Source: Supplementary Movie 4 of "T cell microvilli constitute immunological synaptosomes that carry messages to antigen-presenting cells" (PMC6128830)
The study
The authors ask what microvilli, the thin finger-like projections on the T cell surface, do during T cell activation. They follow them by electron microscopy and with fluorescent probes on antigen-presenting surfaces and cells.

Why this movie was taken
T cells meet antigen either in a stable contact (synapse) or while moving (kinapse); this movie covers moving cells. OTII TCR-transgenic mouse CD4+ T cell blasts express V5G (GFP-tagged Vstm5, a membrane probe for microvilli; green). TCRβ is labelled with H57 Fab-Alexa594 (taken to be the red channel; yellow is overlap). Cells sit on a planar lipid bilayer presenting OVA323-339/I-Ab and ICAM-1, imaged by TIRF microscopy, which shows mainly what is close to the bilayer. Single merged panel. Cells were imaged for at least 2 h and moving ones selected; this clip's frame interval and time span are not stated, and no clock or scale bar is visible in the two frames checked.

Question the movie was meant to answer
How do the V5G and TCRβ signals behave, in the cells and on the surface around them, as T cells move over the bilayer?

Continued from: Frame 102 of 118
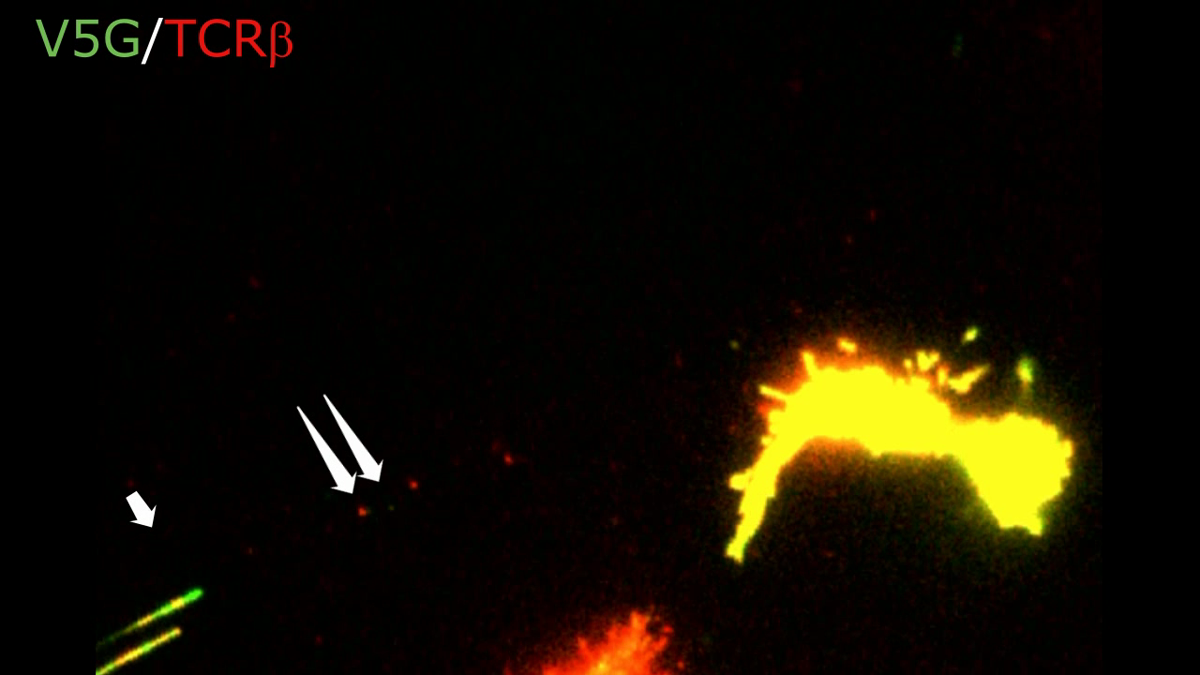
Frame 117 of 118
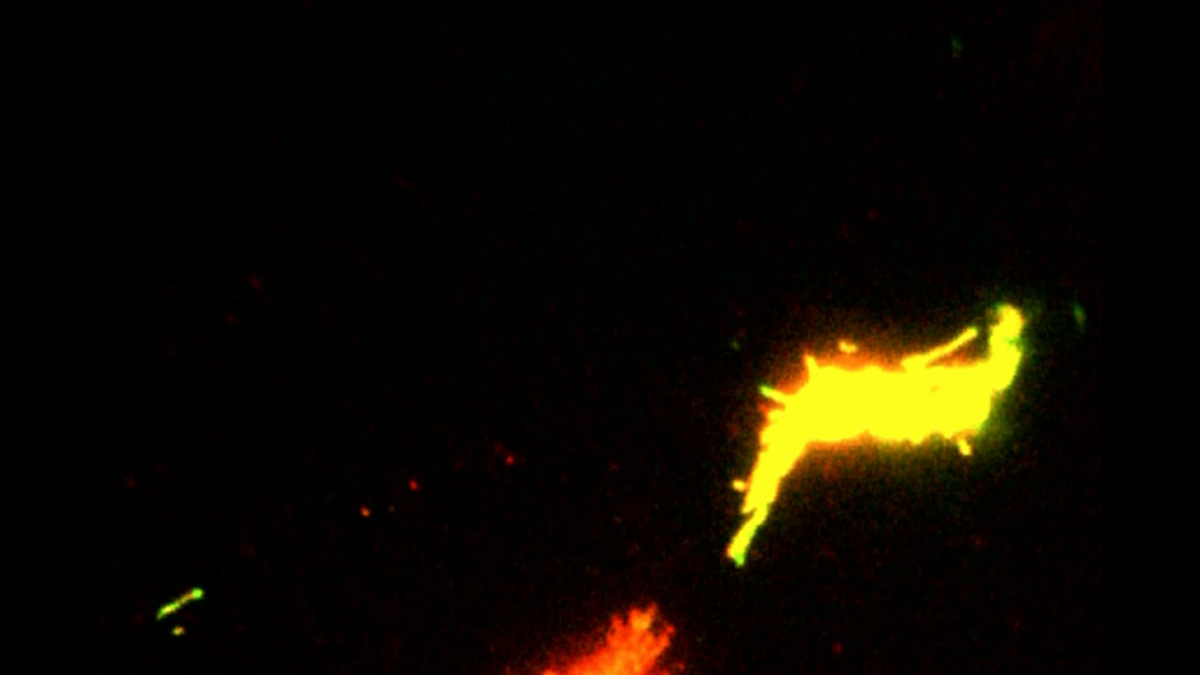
The neighbouring T cell, now out of view, finally loses the visible connection to its two long rear fibres. Both stay extended with fixed tips for most of the interval; the upper one's cellward part dims and then returns, so dimming alone did not mean a break. Then both shafts are lost in the same single frame. The upper one leaves its outer segment, carrying V5G and TCRβ, and the lower one a small dot with both markers, each at its original tip. Losing both together points to one pull by the hidden cell. Probably tension snapped the shafts while TCR–pMHC and LFA-1 bonds held the ends, although both could have been lifted at once. Here microvillar membrane stays with the receptor, but only briefly so far, and several earlier V5G remnants faded. The older TCRβ dots hold, and so does the faint deposit with both markers beside the central cell, so release of small receptor-bearing pieces remains the best-supported outcome.

The central T cell collapses one arm, then touches down ahead as a separate V5G-rich patch that gains TCRβ and joins the body, again probably an arching lamella. A thread at the old arm vanishes. The finger tip I called a possible deposit has regained its shaft, so it was still tethered. Its rear holds.

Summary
The T cell blasts probe the antigen and ICAM-1 bilayer with membrane carrying V5G and TCRβ, make contacts at the front and break them at the rear. The neighbouring cell spread by frame 5, was crawling by 14 and crossed the field; its body was out of view by 97, leaving two rear fibres that stayed until about 115. Its front advanced in steps, sometimes as a band with both markers ahead of a V5G-dominated strip (17, 20), sometimes as a V5G-rich rim (23). Behind it, adhesive tips held while the body advanced, so the rear stretched into fibres (20–41) that thinned, recoiled or broke (37–46, 71–87, 115–117). Many apparent fragments rejoined or faded, and several anchored tips let go without residue (87–97); TCRβ dots and a few V5G-bearing pieces held their positions. The central cell kept throwing out and collapsing fronts while its rear stayed mostly anchored, apart from partial withdrawal around 79 and re-extension by 87, so it reshaped more than it travelled. Traction against TCR–pMHC and LFA-1–ICAM-1 bonds probably drives the breakage, but neither bonds nor force were measured. Membrane-budding enzymes may help: in other work, knocking down Vps4a/b reduced shedding of T cell microvilli on a similar bilayer (PMC10205730). Frame interval is unknown.

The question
Largely answered. In the cells, V5G and TCRβ overlap, though saturation hides finer detail; V5G often dominates advancing rims. As the neighbour moves, both markers draw into rear fibres (20, 41, 66), and material stays on ground that was bare before it came. Some pieces keep both markers: a dot freed about 41–46 that lasts to 117 while dimming, and a rod and a dot freed at 116. Others keep mainly TCRβ (from 37, 46, 71, 79 and 87 on). A faint dot with V5G alone lasts from 34 to about 80, and V5G-rich pieces of the far thread stay on past 90. This supports release of microvillar membrane and receptor. Tethers outside TIRF range make individual breaks uncertain, and the last rod and dot are recent. One bright TCRβ dot on the path was already present in frame 1, so it is not evidence of release.

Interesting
1. TCRβ often outlasts V5G at old tips (37, 71–87). At two of them V5G fell roughly seven- to tenfold while TCRβ kept about two thirds, yet the deposit freed at 41–46 kept both in similar proportion, so simple V5G bleaching does not explain it. Receptor may stay on pMHC in tiny membrane pieces while most microvillar membrane recoils. The V5G-only dot is an exception. Fairly sure of the pattern, unsure of the cause. Test with a lipid dye, unsaturated single-channel imaging, electron microscopy of the deposits, and null-peptide bilayers.

2. New contact often begins as a V5G-rich rim, crescent or separate patch that later gains TCRβ (48–53, 110–113). An arching lamella may touch down first, with receptor arriving or membrane flattening afterwards. Moderately sure of the order in these events, but other fronts touched down with both markers (17, 46) and not all V5G rims filled. Test with interference reflection or lattice light-sheet imaging plus single-TCR tracking.

3. One cell travels and deposits along its path while the other, on the same bilayer, stays anchored by its rear. Adhesion or rear contractility may set both migration and deposition. Speculative, with two cells. Test by varying ICAM-1 and pMHC density or inhibiting myosin II, and counting deposits per distance travelled; Vps4 inhibition would separate enzymatic scission from tearing.

